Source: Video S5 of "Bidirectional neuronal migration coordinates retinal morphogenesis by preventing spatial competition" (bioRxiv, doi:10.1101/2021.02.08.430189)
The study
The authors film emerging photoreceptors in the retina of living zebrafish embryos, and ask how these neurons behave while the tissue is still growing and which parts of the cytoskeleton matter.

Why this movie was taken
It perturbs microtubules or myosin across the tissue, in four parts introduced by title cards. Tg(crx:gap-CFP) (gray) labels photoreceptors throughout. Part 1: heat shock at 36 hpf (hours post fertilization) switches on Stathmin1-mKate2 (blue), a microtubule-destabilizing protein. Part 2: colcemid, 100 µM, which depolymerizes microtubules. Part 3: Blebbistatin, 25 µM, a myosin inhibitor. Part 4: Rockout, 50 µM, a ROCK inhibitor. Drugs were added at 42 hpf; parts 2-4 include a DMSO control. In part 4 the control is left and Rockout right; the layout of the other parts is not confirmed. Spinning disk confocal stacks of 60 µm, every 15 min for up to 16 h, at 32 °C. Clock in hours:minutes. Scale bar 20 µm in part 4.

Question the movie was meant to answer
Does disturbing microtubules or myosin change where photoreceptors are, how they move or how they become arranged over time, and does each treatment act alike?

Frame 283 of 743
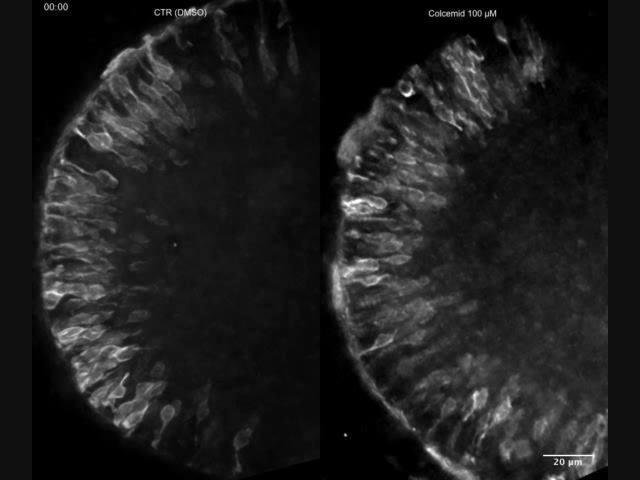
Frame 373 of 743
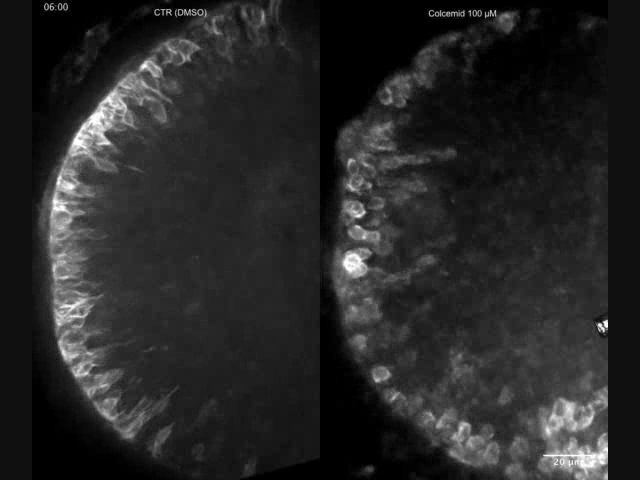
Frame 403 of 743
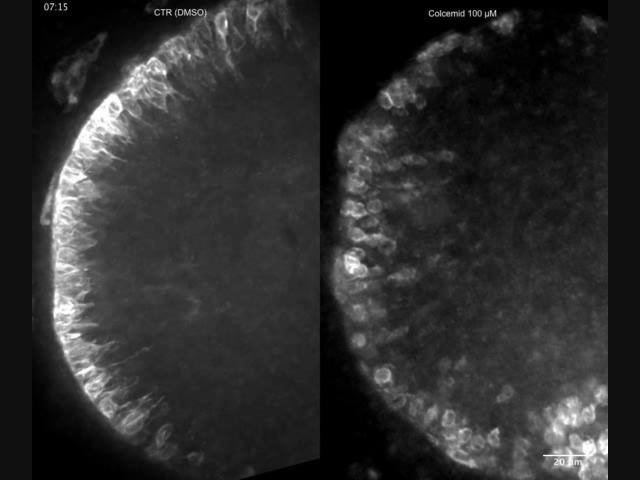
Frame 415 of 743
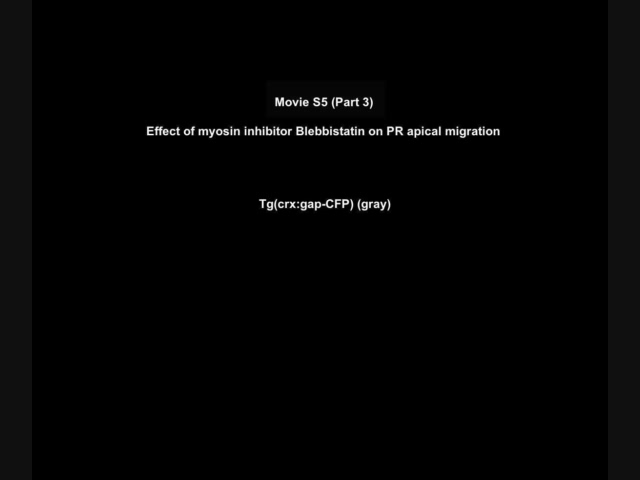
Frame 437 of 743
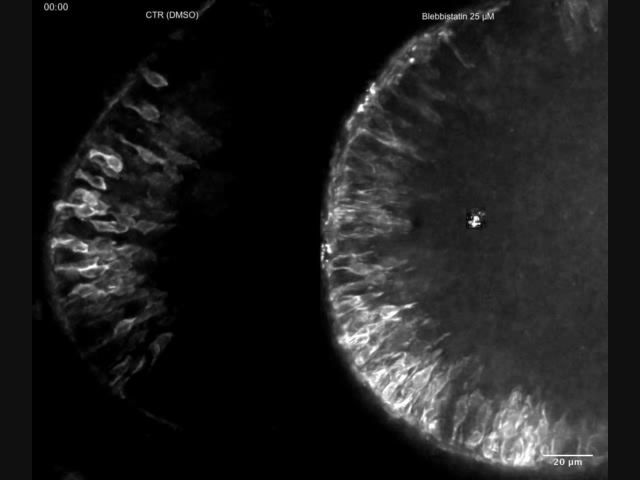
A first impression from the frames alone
Some apical 'returners' may be crx-positive precursors trapped in mitosis. Seen: round CFP-outlined cells appear along the rim. One isolated ring-like cell is present from about 03:00 to 07:15 in nearly the same place and does not divide or elongate. Known: depolymerizing microtubules arrests cells in mitosis, and zebrafish photoreceptor precursors can express crx before a last apical division. Inference: part of the apical accumulation could be precursors arriving to divide and becoming stuck, so colcemid would not purely report postmitotic return. The round shape could also simply reflect loss of columnar form.

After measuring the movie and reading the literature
One drug-treated photoreceptor may be stuck dividing
In one fish retina treated with a microtubule-destroying drug, one labelled young photoreceptor at the outer surface became a ball and stayed so for over five hours, as a cell jammed in division might, but its DNA was not imaged, so this is untested.

The deciding test is missing. Mitotic arrest needs a view of the chromosomes, and none of the round cells in this movie has one. What follows concerns one named cell in one colcemid retina.

Colcemid removes microtubules, and the authors use it to ask whether young photoreceptors need them to return apically. Dividing cells need microtubules too, so a labelled cell with a division still to make would reach the apex and stop.

The cell is there. With held frames removed, it is a ring in 22 consecutive time points, 02:00 to 07:15, an hour earlier than reported. It stays 5.1-5.9 um across, shifts by at most 3.4 um and never divides or elongates. An elongated cell probably precedes it: aspect ratio 1.5-2.7 up to 01:15, then 1.07-1.24 from 02:15. The step between is uneven, with a drop in segmented area at 01:45, and the link is by position. Long-lived rings number 13 in colcemid and 2 in its DMSO panel, but another DMSO panel also gave long tracks, so this count does not establish a drug effect.

For arrest: Norden 2009 found that retinal progenitors in colcemide still rise and then stay in M phase. In Supplementary Video 7, 2 of 2 marked nuclei in part 1 condense and remain so, although their crx state is unreadable; in part 2, 1 of 2 divided early. In the source's Fig. 5F, about 4 of about 18 apical pH3+ nuclei, by eye, seem outlined by crx-CFP. Dividing photoreceptor precursors are known.

Against: about 14 of those 18 have no clear crx outline, and that panel is an earlier stage, saturated and open to overlap. EdU looks mostly absent from crx+ cells, and 0 of 387 Otx2+ organoid cells took up EdU. Many rim cells become compact in colcemid, some slowly, which simple loss of columnar form explains.

I put mitotic arrest at 0.5 for this cell, postmitotic rounding at 0.4 and death at 0.1. Rounding and persistence are seen; their cause is untested, and the share of 'returners' affected is unmeasured. The paper shows relevant staining and, in the passages I read, does not discuss or count this. Its statement that cells reach the apex without microtubules stands. What is left as new is small: a possible extra class of cell in a known drug response. Scoring pH3 per crx+ cell at 42 hpf plus 2-7 h colcemid would settle it.

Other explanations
1. Postmitotic photoreceptor that rounded after losing microtubules and its processes: about 0.4 for this cell, and likely for most other round rim cells. For: general compaction of rim cells; the cell near (360,343) is pear-shaped until about 3:30 and round by about 4:30; missing S-phase label. Against: sharper change and nearly perfect sphere in the ring cell.
2. Dying or extruding cell: about 0.1. For: drug damage, dimming tissue, the small area at 1:45. Against: stable size and rim for 5 h, no fragments. No death marker was available.
3. Frame holds, end-on view or projection: low. Holds were removed; the ring shifts over 22 real time points. Projection cannot be fully excluded without the stacks.

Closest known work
Nearest opened: PMC2791877 (Norden 2009, passages by keyword): retinal progenitors in 20 uM colcemide still rise apically and arrest in M phase. Same: tissue, drug, arrival then arrest. Differs: no crx identity. PMC5249142 (opened by keyword): Anillin-eGFP+ cycling cells in the outer nuclear layer, consistent with dividing committed photoreceptor precursors; no drug, later stage. PMC7679139 (opened by keyword): early neurogenic divisions; passages not directly relevant. PMC3773785 (Suzuki 2013, cone types by terminal divisions of dedicated precursors): could not be opened, known only from title and citations. Left as new: only the suggestion that crx+ cells could be among those arrested in the apical-return assay, from one cell here and a by-eye reading of one published panel.

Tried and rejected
Loose ring detector: fired on columnar cells at time 0 in both panels. Strict detector across drugs: not usable, because magnification and display differ, one DMSO panel gave 2 long tracks and both Rockout halves gave none. Search for round-then-split cells in the DMSO lower rim: inconclusive, crowding and 15 min sampling. Reading crx identity of arrested nuclei in S7: not possible under bright neighbouring membranes. Pixel colocalisation in Fig. 5F: file not in the sandbox. Suzuki 2013: not accessible.

